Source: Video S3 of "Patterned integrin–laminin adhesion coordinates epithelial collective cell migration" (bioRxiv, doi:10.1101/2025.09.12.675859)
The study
The authors use mutants to test what integrin receptors and laminin, a basement membrane protein, do in the zebrafish posterior lateral line. In this system a group of cells, the primordium, migrates along the trunk and deposits sense-organ clusters (neuromasts). These stay connected by a chain of interneuromast cells, which lies along the posterior lateral line nerve.

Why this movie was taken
It films the interneuromast cell region in a living embryo homozygous mutant for lama5 (laminin alpha5; label "lama5 -/-"). A separate movie, Video S2, shows the same region in control siblings. The embryo carries cldnb:GFP, a lyn-tagged GFP reporter for lateral line cells that also labels skin; it is shown in grey, in a single panel. Imaging started at 30 hours post fertilization. The printed clock (hours:minutes) runs from 00:00 to 02:12 h over 31 frames, so about 4.4 min apart if evenly spaced. Scale bar 20 µm.

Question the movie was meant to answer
How do interneuromast cells behave over time, in shape, movement and arrangement, in an embryo lacking laminin alpha5?

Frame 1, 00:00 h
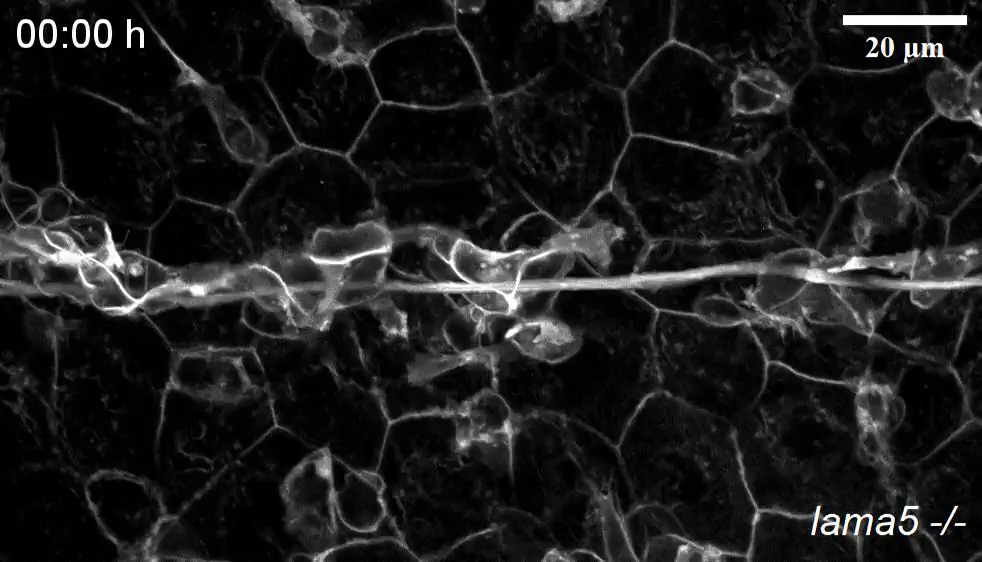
The interneuromast cells are a thin chain of lateral line cells left behind by the migrating primordium, running between the skin and the underlying trunk tissue along the lateral line nerve. Normally they are stretched along the nerve and linked end to end, joining the neuromasts and later serving as progenitors for new ones. Laminin alpha5 helps build the basement membrane beneath the epidermis, which cells grip through integrins. The movie tests whether the chain can keep its shape, contacts and position without it.

At 30 hpf, the membrane-targeted GFP shows a disorganised chain. The straight, continuous cable is probably the nerve's axon bundle, so the path itself looks intact. The cells along it are irregular: some are blocky or rounded, they overlap in clumps, and several bulge to either side. Between two clumps, a stretch of about 20 µm has nerve but no obvious cell body. A broad, ragged-edged extension reaches toward this gap, probably a lamellipodium. Another cell, rounded at one end with a flat process, lies just off the nerve; it may be a displaced interneuromast cell or a labelled skin cell.

Large polygonal skin cells surround the chain, with small labelled cells of uncertain identity among them. One frame cannot show whether the chain is breaking or was laid down this way.

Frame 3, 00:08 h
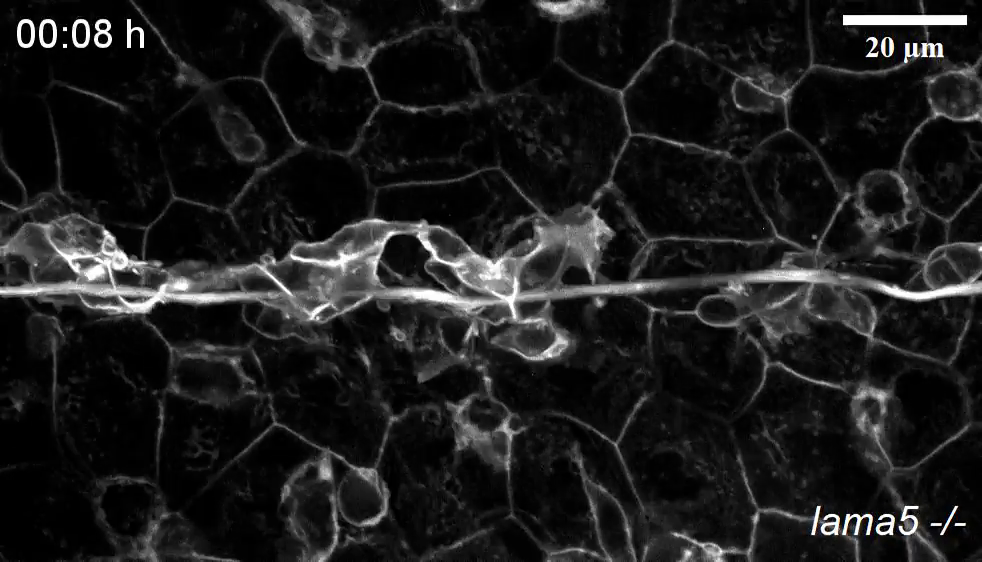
The interneuromast cells are changing shape and remodelling their contacts within minutes, while the skin borders hold nearly still, so this is active cell movement rather than drift. The nerve moves too: it shifts by 1-2 µm and dips where a rounded cell of the far group lies against it, so it is not rigidly held.

Left of the gap, the blocky cell flattens and lengthens. The dim link to the neighbouring clump brightens by 00:04 into a bridge that arches off the nerve, with a cell-free opening beneath it. The cells therefore still hold each other here while having little contact with the nerve. Without laminin alpha5, weak grip on the basement membrane could let cell-cell tension lift the chain sideways, but this is a guess.

The cell facing the gap keeps its lamellipodium and fans it into a broader, spiky edge, yet the gap stays open. Across it, the ragged protrusions of the opposite group also change shape, and a bright process along the nerve disappears, by retraction or by leaving the focal plane. The off-nerve cell loses its bright flap and becomes almond-shaped, without clearly rejoining the chain.

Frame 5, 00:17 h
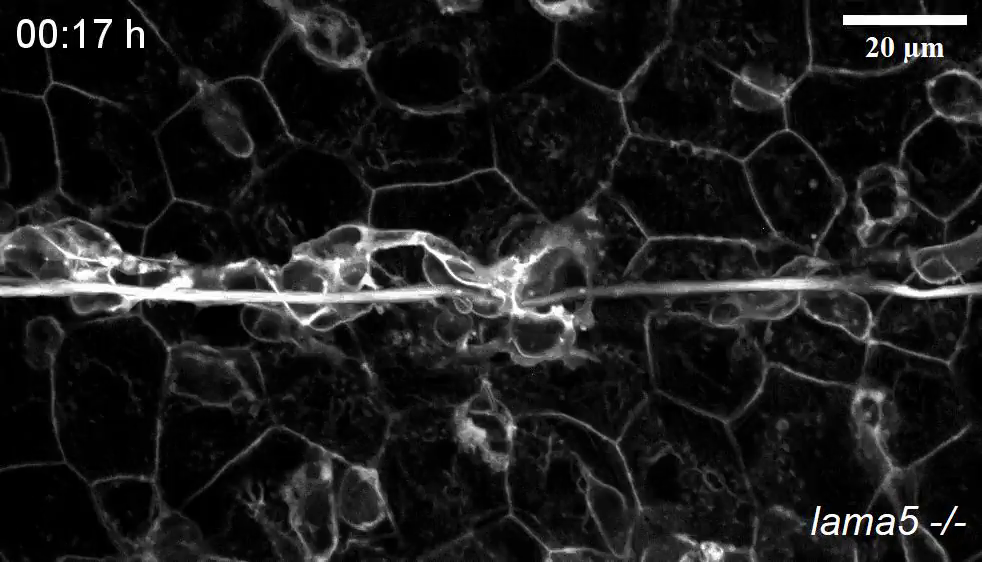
The interneuromast cells keep exchanging shape and contacts without pulling back into a single file. The off-nerve cell now belongs to the chain: a bright membrane contact reaches across the nerve and becomes continuous with its upper edge, while its body rounds up from an almond shape. This corrects the earlier doubt: it is probably an interneuromast cell displaced to the other side of the nerve, still held by its neighbours.

The bridge persists, drawn into a slim, straight span between the two groups, and the opening beneath it widens slightly as the left group's edge pulls back. That fits tension carried through cell-cell junctions with little anchorage below, although weak anchorage is inferred.

The cell facing the gap loses its spiky edge but keeps a broad, arched sheet with a thin process reaching toward the nerve; the gap stays open. Across it, the ragged protrusions are no longer visible and smoother outlines lie along the nerve. Retraction is likely, but nearby skin borders also changed, so a focus shift may contribute.

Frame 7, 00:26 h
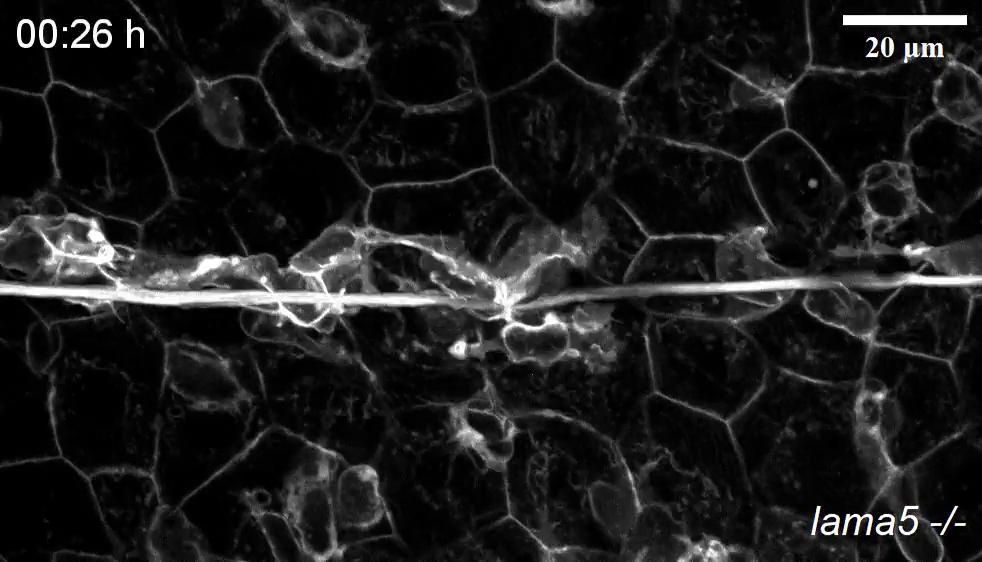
The interneuromast cells keep probing for contacts without tightening into a single file. The bridge persists but turns from a smooth span into a ragged, slanting band, and the opening beneath it enlarges as the cell lying under it thins. The bridge and the gap-facing cell now converge on one bright point at the nerve. This is probably a shared cell-cell junction or overlapping membranes bearing tension, as the GFP marks membrane, not force.

The displaced cell stays across the nerve, but its link to that point has narrowed. It spreads a ruffled sheet toward the gap and a thin, bright-tipped process the opposite way. Across the gap, a broad, spiky sheet emerges beside the nerve, so protrusion there comes and goes, yet no cells meet. The dip in the nerve beyond that sheet straightens by about 2 µm, so the axon bundle bends and recovers within minutes.

Farther left, the end group compacts while its neighbour flattens along the nerve; fine threads remain between them, probably retraction fibres. The cells can clearly still protrude; what looks deficient is stable, aligned attachment, consistent with weak matrix grip but not proof of it.

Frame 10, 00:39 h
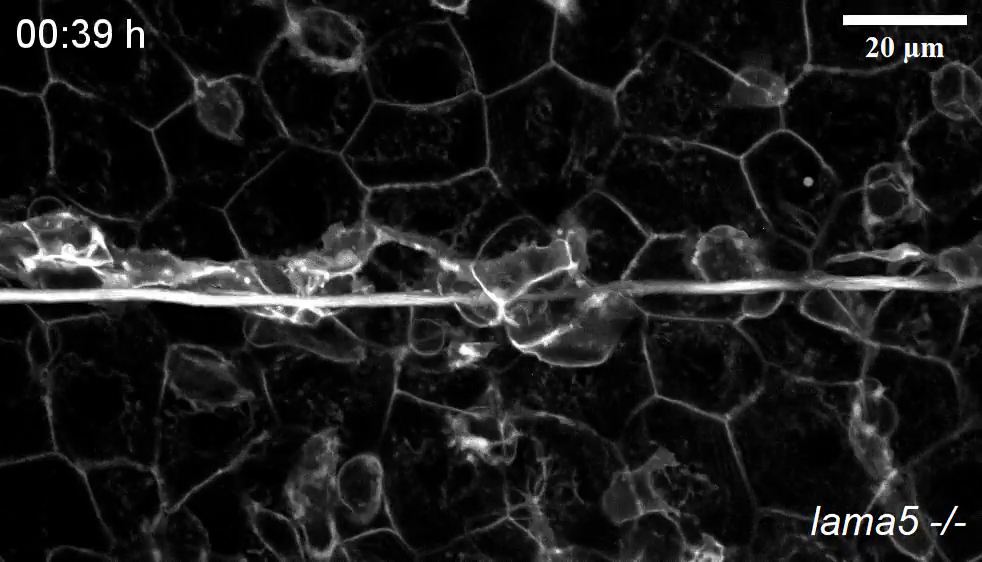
The displaced interneuromast cell is now spreading instead of only probing. Over about 13 minutes its compact body and ruffled edge become a broad, smooth-fronted sheet that reaches along and up to the nerve. The bare stretch narrows from about 15 to 9 µm, and from both sides: the sheet's front gains about 2 µm beyond the earlier ruffle, while the opposite cell moves 3-4 µm toward it. No contact across the gap is visible. Spreading this far without laminin alpha5 means the cell still finds some traction, perhaps on the nerve, on skin cells or on other matrix, so "weak grip" cannot mean no grip. Its rear process shrinks to a bright remnant, probably retraction.

The bright point shared with the gap-facing cell stays strong through 00:35, then resolves into thin, straight membrane contacts as both cells spread. That favours folded or overlapping membranes as much of its brightness. The bridge remains, still arching over its opening.

Across the gap, the advancing cell loses its spikes and rounds up. Farther left, the threads give way to broader contact between the end group and its flattened neighbour, so separation there was temporary.

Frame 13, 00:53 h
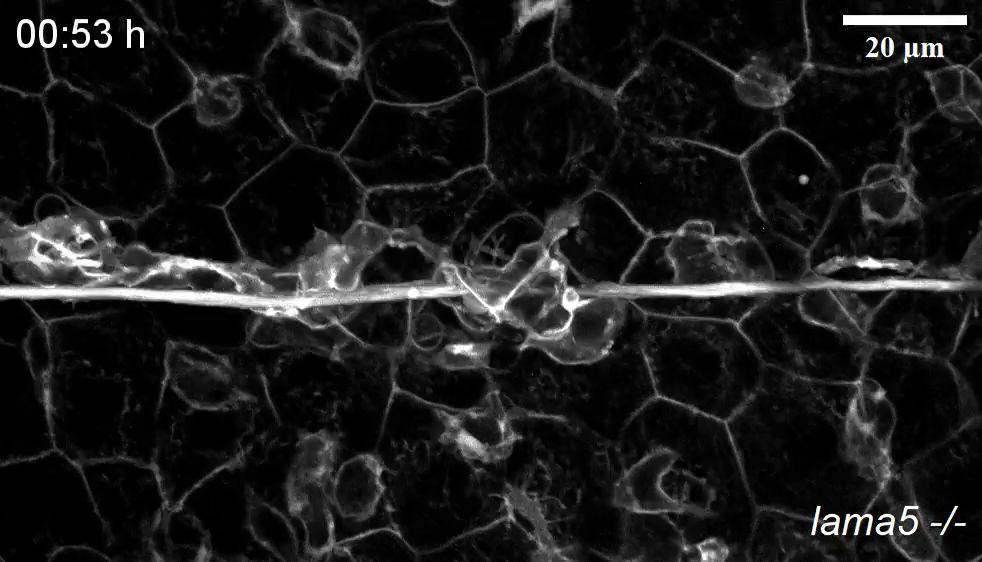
The interneuromast cells on the near side of the gap are crowding into a clump instead of extending along the nerve. Beneath the gap-facing cell, a curved membrane contact forms by 00:48 and outlines a compartment straddling the nerve, with the displaced cell's sheet now on its far side. The "displaced cell" of earlier notes may therefore be two cells, although one cell folding under another would look similar.

The sheet's front draws back by 1-2 µm into a rounded lobe, so its advance was not consolidated. Across the gap, the rounded cell respreads another 4 µm toward it, bringing the two sides within about 7 µm; they still do not touch. The gap-facing cell meanwhile pushes a process away from the nerve, toward the overlying skin borders, suggesting protrusions are poorly guided along the nerve.

The bridge survives above its opening, even as the left group rounds up and respreads. Farther left, the end group compacts while its flattened neighbour thins, with slits between it and the nerve. Neighbours keep holding one another while the chain's alignment fails, consistent with poor matrix anchorage, which this movie cannot show directly.

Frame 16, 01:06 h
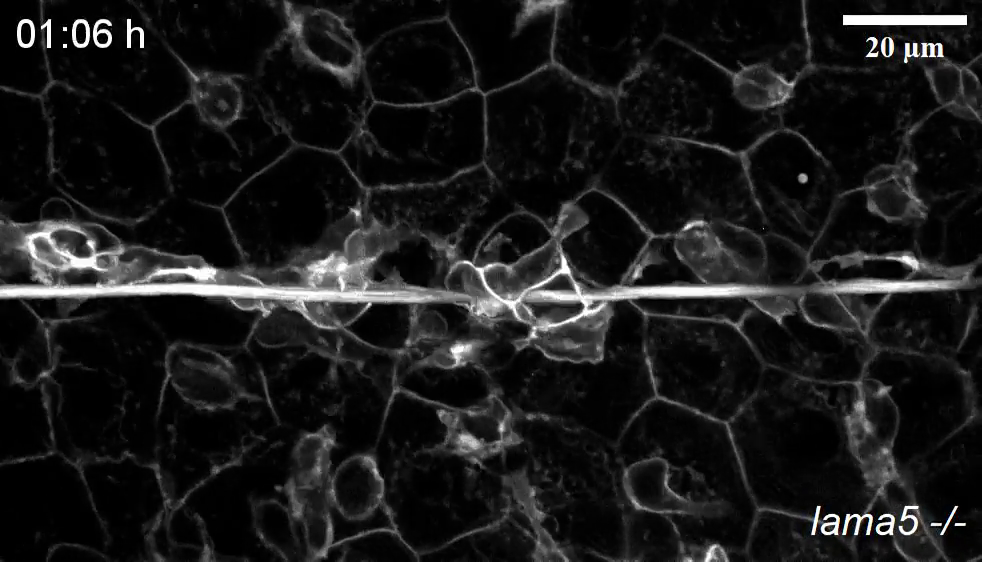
The interneuromast cells are packing more tightly into clumps, while the link between clumps weakens. The bridge, a smooth, bright-edged arch at 00:53, fades by 00:57 and by 01:06 is a dim, ragged band barely traceable to the central clump. It is probably thinning as the cells at either end pull away, although it may partly have left focus; a complete break is not clear. The left group meanwhile throws a broad, spiky sheet away from the nerve, then partly withdraws it, so this protrusion again adds no length along the path.

In the central clump, curved membranes become straight contacts meeting at sharp corners across the nerve. That favours several adhering cells over one folded cell, with junctional tension a likely cause. The gap-facing cell's off-nerve process narrows to a stalk with a fan-shaped tip. The lower sheet turns angular and retreats about 3 µm, so the gap, nearly closed at 00:53, reopens to about 10 µm. A small ragged process appears along a skin border inside it; which cell owns it is unclear.

Farther left, the flattened neighbour settles back along the nerve and its slits narrow, so detachment there is reversible.

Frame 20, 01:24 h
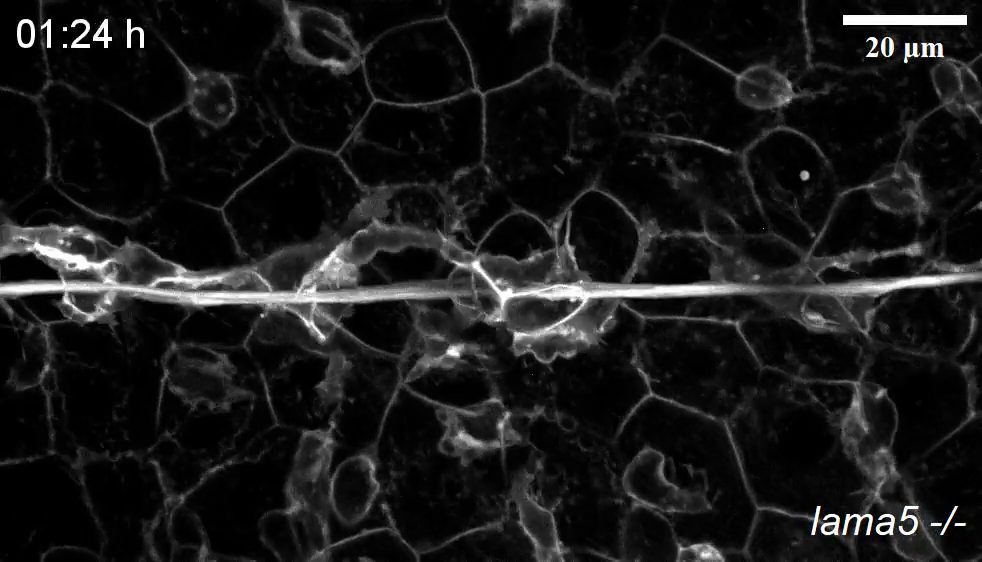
The interneuromast cells rebuild the weakened link between the left and central clumps, so the fading seen by 01:06 was reversible. A rounded lobe from the left group elongates over about 15 minutes into a thick, smooth-edged arm, arching over the opening until it meets the central clump's bright contact at 01:24. The bridge is therefore probably a living cell process that retracts and regrows, not just a passively stretched strand. It again reaches neighbours while bypassing the nerve, which suggests cell-cell adhesion guides it better than the substrate does.

In the central clump, the off-nerve process withdraws to thin threads, probably retraction fibres, while its cell flattens along the nerve. The contact polygon relaxes into a rounded compartment, and the lower sheet becomes scalloped, ruffling without lasting advance. Across the gap, the rounded cell flattens, dims and draws back about 6 µm while spreading across the nerve, widening the bare stretch to about 15 µm. Focus may account for some of the dimming. The ragged process on the skin border stays behind in the gap, possibly a remnant of that cell.

At the far left, the end group pushes a ring-shaped lobe across the nerve, a second displacement off the single-file path.

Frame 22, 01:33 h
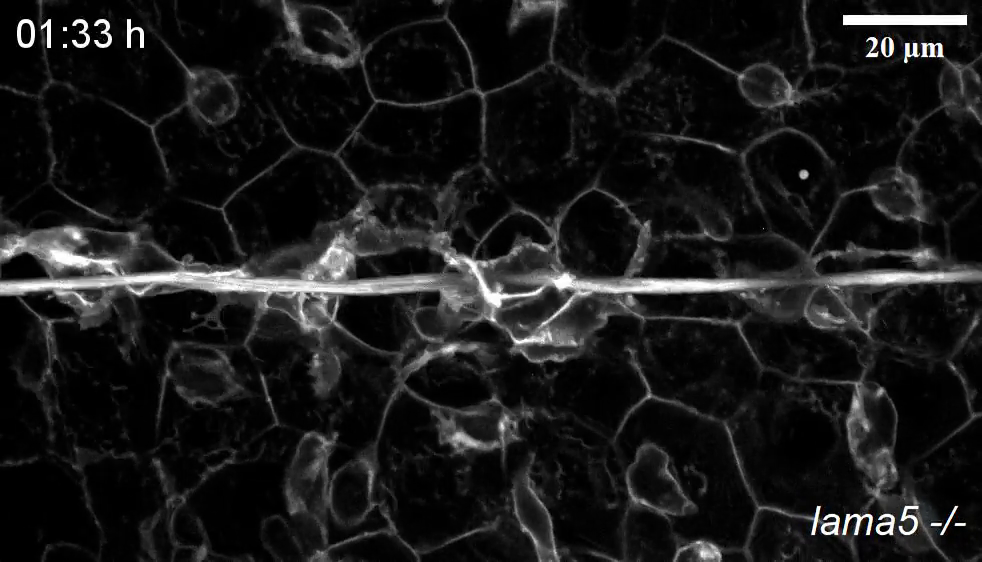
The interneuromast cells renew their contacts but do not settle into a single file. The arm rebuilt by 01:24 keeps its link to the central clump through 01:28, then flattens into a dimmer, rough-edged band by 01:33. The bridge is thus remodelled again within minutes of forming, without clearly breaking. At its base, the left group gathers into a compact bright mass on the nerve, while its straight processes on the other side give way to small rounded compartments, probably folded or newly apposed membranes.

In the central clump, the off-nerve threads disappear by 01:28 as a bright point appears on the nerve near their base. Retracted membrane may have accumulated there, or a contact may have tightened. The rounded compartment becomes angular again, and the lower sheet loses its scallops without closing the gap.

At the far left, the ring-shaped lobe collapses into a low, ragged sheet, so that sideways displacement was partly transient. Protrusion stays vigorous, but little of it becomes stable extension along the nerve.

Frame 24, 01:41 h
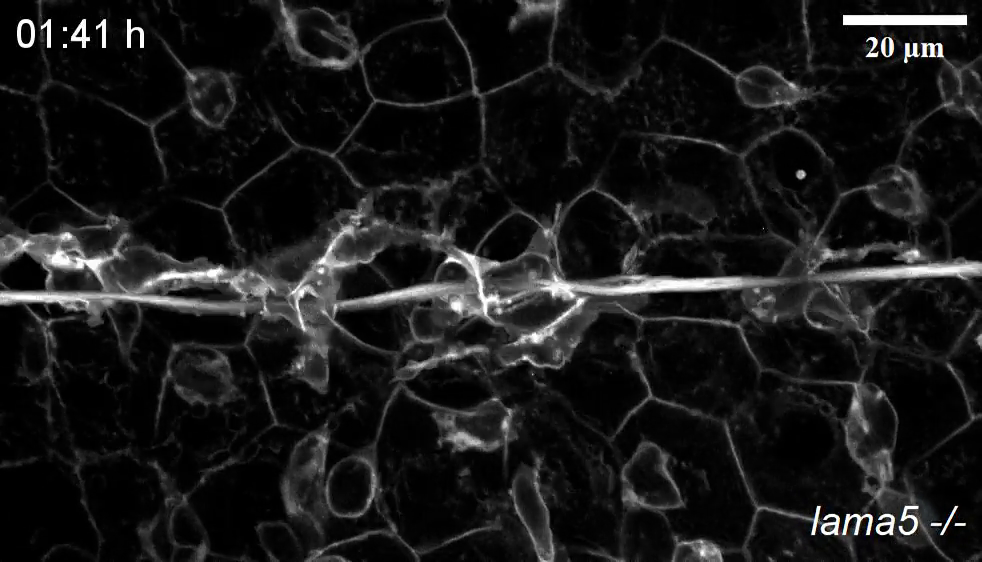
The nerve now bends beside the left group, bowing by about 2-3 µm while the skin borders barely move. It had dipped and recovered once before, early in the movie next to the far group, so the axon bundle is not rigidly fixed to the epidermis. Interneuromast cells may be pulling on it, or a loosely anchored nerve may be moving with underlying tissue; the movie cannot separate these.

As the nerve shifts, the flattened neighbour separates from it along a widening slit while staying joined to adjoining cells, so its earlier resettling did not last. The left group's compact mass loosens by 01:41 into an oblique column that crosses the nerve and feeds the bridge. The nerve dims at that crossing, perhaps because it leaves focus or is covered. The bridge remains connected above a clearer opening.

In the central clump, the gap-facing cell extends another pointed process away from the nerve by 01:37, which narrows by 01:41. The lower sheet's main body contracts into a smaller lobe, but a thin, dim extension creeps a few micrometres along the nerve into the gap. The opposite cells draw back, so about 15 µm stays bare.

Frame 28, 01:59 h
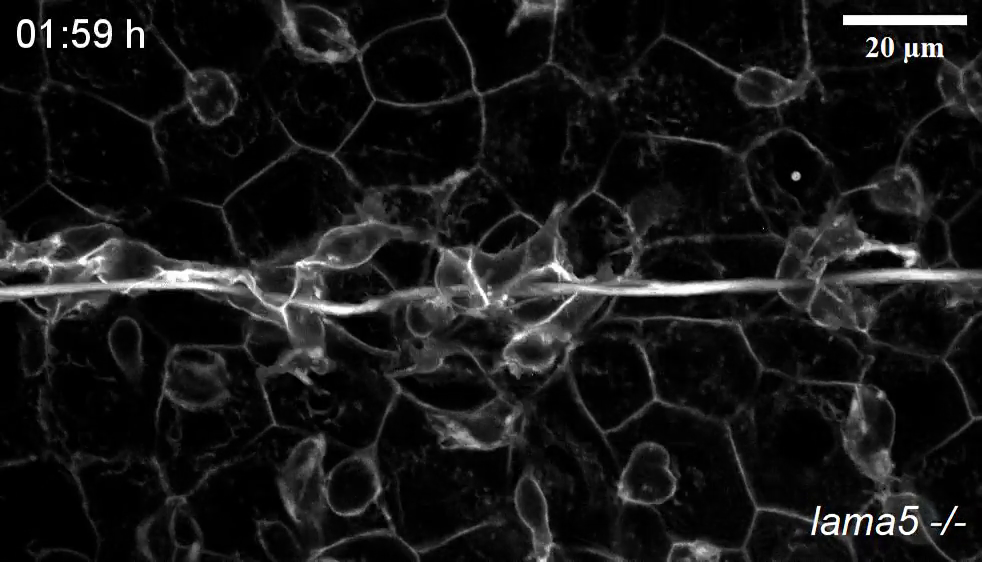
The interneuromast cells are drawing into separate clumps, and the bare stretch of nerve between the central clump and the right-hand group widens from about 15 to more than 25 µm. The displaced cell's lower sheet rounds into a compact, bright-rimmed lobe, while the cells opposite spread away from the nerve or gather across it. Protrusive activity continues, but it does not close the gap.

The nerve straightens by 01:46, then bends again by 01:55, rising to the flattened neighbour and dipping at the left group. The slit therefore narrows partly because the nerve moves, not only because the cell resettles. A bright membrane contact now runs from this neighbour across the nerve at the kink, so cells pulling on each other may deform the nerve, though tissue movement remains possible. The neighbour's rounded bumps, probably transient blebs, smooth out.

The left group's column spreads a foot away from the nerve. Its bridge arm becomes a spindle-shaped body with only a thin, dim link toward the central clump.

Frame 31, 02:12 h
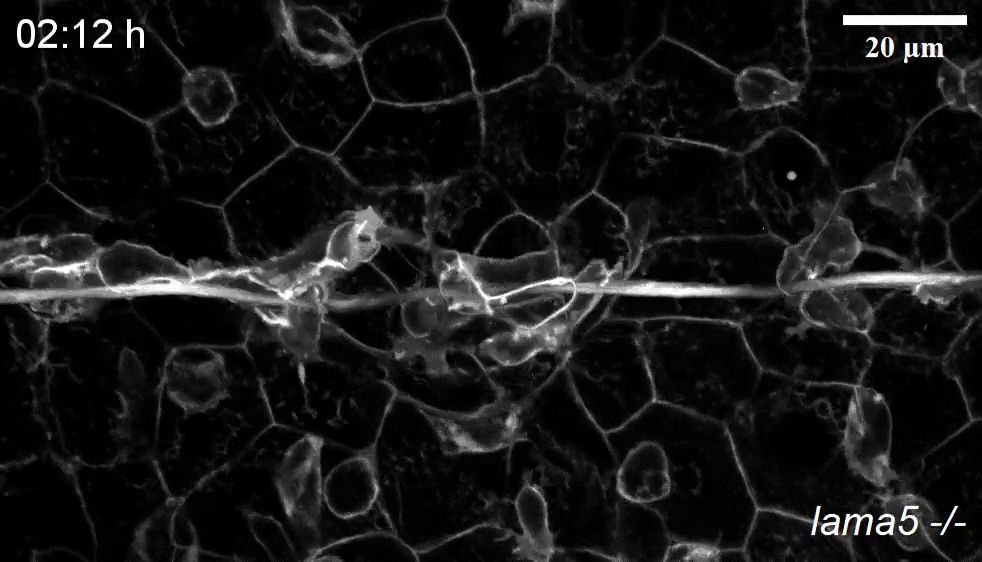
The interneuromast chain ends the movie still clumped, with cells trading protrusions rather than recovering a single file. The nerve's kink relaxes by more than half between 02:04 and 02:12, from about 2.5 to 1 µm, as the bright contact crossing it breaks up and the left group's foot withdraws, leaving a thin thread, probably a retraction fibre. That timing strengthens the idea that these cells were bending the nerve, though tissue movement remains possible.

The spindle-shaped bridge arm ruffles, then rounds up behind a bright, ragged sheet; only dim processes still reach toward the central clump. There, the gap-facing cell absorbs its off-nerve point into a smooth edge while its contacts form a long line beside the nerve, so junctions remodel without dispersing the clump. The lower lobe flattens again. The clump also sends a new ragged process 2-3 µm along the nerve into the gap.

Across the gap, a process along the nerve retracts by 02:08, leaving rounded cells on both sides of it; about 25 µm stays bare. Motility and cell-cell adhesion thus persist without laminin alpha5. In the sibling movie, interneuromast cells also change shape but stay elongated in one continuous cable along the nerve. The disorder therefore goes with the mutant genotype, although one embryo each cannot show how often it occurs.

